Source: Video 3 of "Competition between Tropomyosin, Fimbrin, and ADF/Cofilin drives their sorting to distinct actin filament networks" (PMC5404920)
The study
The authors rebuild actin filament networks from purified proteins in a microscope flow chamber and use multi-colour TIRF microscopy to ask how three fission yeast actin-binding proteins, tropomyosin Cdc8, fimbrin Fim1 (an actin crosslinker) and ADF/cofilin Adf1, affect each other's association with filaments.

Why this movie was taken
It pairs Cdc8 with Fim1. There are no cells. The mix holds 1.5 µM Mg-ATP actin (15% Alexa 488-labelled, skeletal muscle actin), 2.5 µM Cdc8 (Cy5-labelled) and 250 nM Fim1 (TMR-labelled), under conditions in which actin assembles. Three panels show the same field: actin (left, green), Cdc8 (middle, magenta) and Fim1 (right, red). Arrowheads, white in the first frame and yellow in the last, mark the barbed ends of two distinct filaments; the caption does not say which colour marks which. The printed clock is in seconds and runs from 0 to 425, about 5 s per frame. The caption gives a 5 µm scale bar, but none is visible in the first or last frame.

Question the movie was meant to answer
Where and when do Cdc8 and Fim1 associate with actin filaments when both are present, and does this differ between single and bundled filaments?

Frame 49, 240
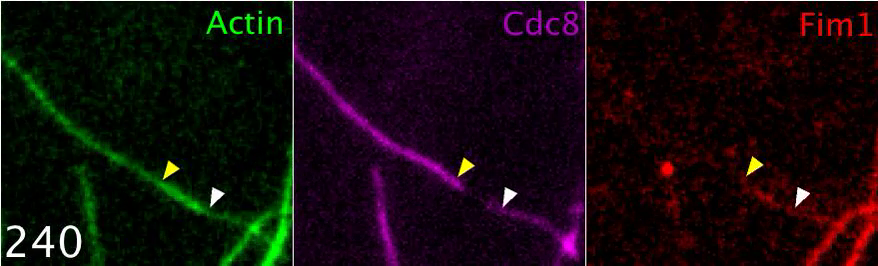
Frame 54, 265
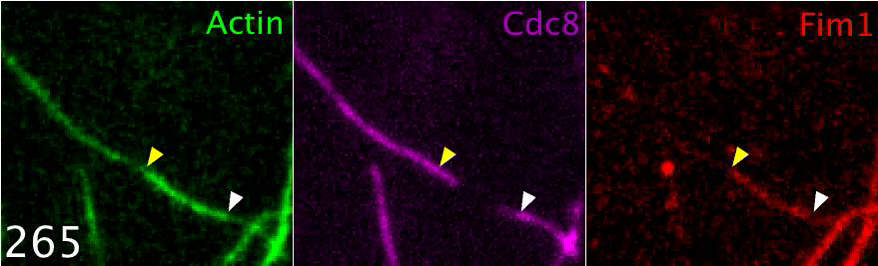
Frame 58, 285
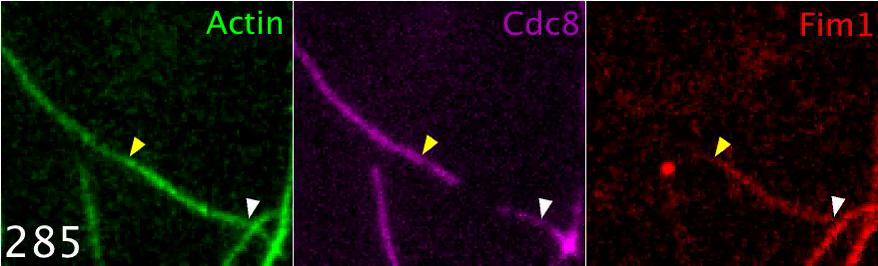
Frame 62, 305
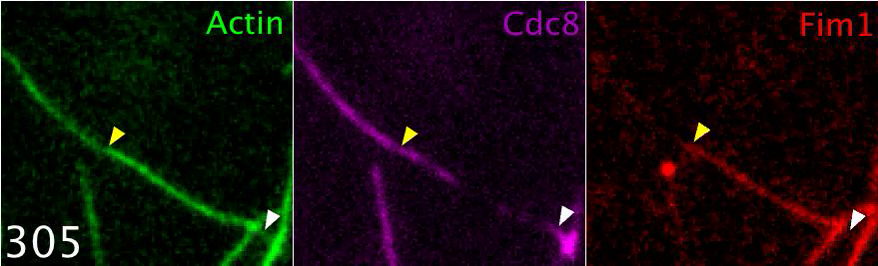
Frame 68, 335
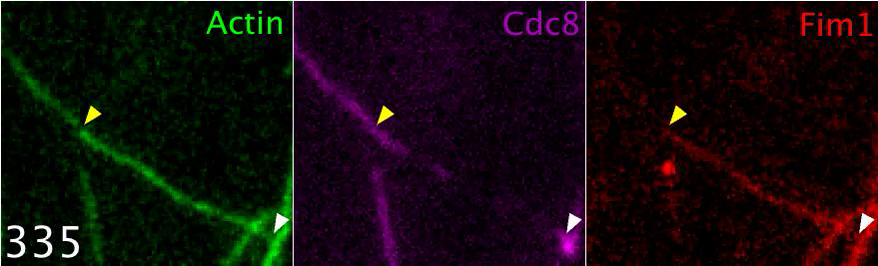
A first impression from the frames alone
The cable ends facing the gap are the last Cdc8 to leave; the coats fail from inside. In the frames, the inner edge of the white-filament coat barely moves from about clock 240 to 305 although it is Fim1-lined. Cdc8 then disappears behind it, and the first island is left at or very near that old edge. On the arch side, after the early retreat, the inner edge also holds from about 255–265, and the last faint patch (to about 325–330) lies close to it while Cdc8 nearer the arch fades. If dimers left mainly from exposed ends, these ends should go first. Inference: Fim1 enters cable interiors, while end dimers are held by something else (a lattice defect, local absence of bridges, a surface contact, or faster exchange with free Cdc8 at an end). The brief patch left by the white-marked tip at 260 could account for the arch-side remnant.

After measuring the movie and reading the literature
Protein coat breaks inside, stranding stubs near ends
In 3 of 3 tropomyosin coats in one movie, the exposed end of the coat shrank first, then a gap opened further in and left a short stub about a micrometre inside the old end; similar stubs were also left deep inside one coat, so the end itself is not shown to be special.

Cdc8 tropomyosin coats single actin filaments and fimbrin Fim1 strips it once filaments are bundled. The first reader saw the coat ends facing the gap go last, and proposed that Fim1 enters from inside while end dimers are held.

Two limits come first. The other movies opened cannot test this: Video 6 has no long coats and Video 2 no Fim1. Everything rests on three coats on two bundles in one movie. And no test of cause was possible.

I traced the contour in frames 43-86 and built kymographs along it. An unbundled filament nearby kept its Cdc8, so bleaching is not the cause.

The interior breach is real. In the left coat a gap opens at frame 57, about 1.5 µm behind the edge, and is empty by frame 64 while Cdc8 nearer the end survives as a stub to the last frame. An earlier coat on the Fim1-lined arch does the same in frames 1-20. On the arch side of the main bundle the effect is weak: the remnant is last at low thresholds but not at 0.7.

'Ends are last' is too strong. In 3 of 3 coats the outer end recedes first, and the stub forms 17-24 px (0.7-1.0 µm) inside the starting edge. Re-registering each frame on the Cdc8 pattern elsewhere keeps the retreat. The end does move more slowly than the interior front, 1.1 against 3.4 px per frame. Similar stubs lie deep in the coat, where there was never an end.

Is the end special? With randomly placed stubs, all three ends would have one this close with probability 0.03-0.15, and the two of the main bundle 0.10-0.29. Chance is not excluded, though it is not favoured; the spacing rests on few stubs.

The suggested causes are mostly unsupported. Fim1 is not reduced at the tip stub and is higher at the arch remnant; the clock-260 patch is 16 px from that remnant. Places with more Cdc8 beforehand last somewhat longer, but the bins are not independent. Actin is higher at the tip stub and lower at the arch remnant, so it gives no consistent clue.

Fig 5E of the source paper already plots this event, stub included, and its text describes stripping from a few initial points. Dissociation initiation and final points are also defined for tropomyosin on single filaments (PMC6287813). Scattered breaches plus slow end loss is the best reading, about 65% likely. What is added is a measured order of loss in three coats, not evidence that ends are protected.

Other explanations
1) End dimers are held or exchange faster (reader). For: end 1.1 against interior front 3.4 px/frame; three of three ends have a stub within 24 px (chance 0.03-0.15). Against: outermost 17-24 px go first in every coat; stubs also lie deep inside. ~12%.

2) Bridges missing at the stub. Against: Fim1 minus neighbours -2.5 +/- 3.6 units at the tip stub, +29 +/- 6 at the arch remnant, +12 +/- 8 at -240. Only sub-resolution absence survives. ~5%.

3) Stubs mark places already richer in Cdc8. For: -240 and the arch remnant sit on earlier peaks; pre-bundling Cdc8 against delay Spearman 0.56 (0.38 for arc > -262), neighbouring bins not independent and late ones censored. Against: the tip stub is about 8 px from the nearest earlier peak. ~13%; may act with the best explanation.

4) Sticking to the surface or a lattice defect. For: stubs are stationary and 11-13 px long; actin at the tip stub is 12.6 +/- 3.8 above neighbours, but 14.6 +/- 5.7 below at the arch remnant. Untested. In the remainder.

5) Artefact (arrowheads, drift, bleaching). Against: arrowheads masked, breach persists after the arrowhead moves on, re-registered edge agrees, bystander steady. The breach does first appear beside the yellow arrowhead at frame 57. <2%.

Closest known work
PMC5404920 (source, opened by passages and figures): nearest; same event and kymograph, stripping from a few points. Left as new: only that the end shrinks first and more slowly than the interior front, and where the stubs lie, in 3 coats.
PMC6287813 (opened by passages): Tpm1.1 on single filaments; defines dissociation initiation points and final dissociation points during washout. Same kind of behaviour; different tropomyosin, no bundler, no bundles.
PMC6557641 (opened by passages): cooperative Cdc8 loss from Fim1 bundles; passages read say nothing on ends or stubs.
PMC9478642 and PMC10949937: search results only, not opened.

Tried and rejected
Arrowhead artefact: masked and colour-checked. Bleaching: bystander steady. Contour sliding: independent registration keeps the edge retreat. Fim1 depletion at stubs: not found. Clock-260 patch as source of the arch remnant: 16 px away. Video 6 as a repeat: no long coats. My first statement that stub placement is 'about what chance would give' was too strong; the simulation leaves chance possible but not favoured for all three ends. My first pixel scale (0.054) was wrong; 0.042 matches Fig 5E. A check stopped with an error after its table; edges were recomputed in a check. Actin step times near arc -72 to -102 were unreliable, so Fim1 arrival was used.

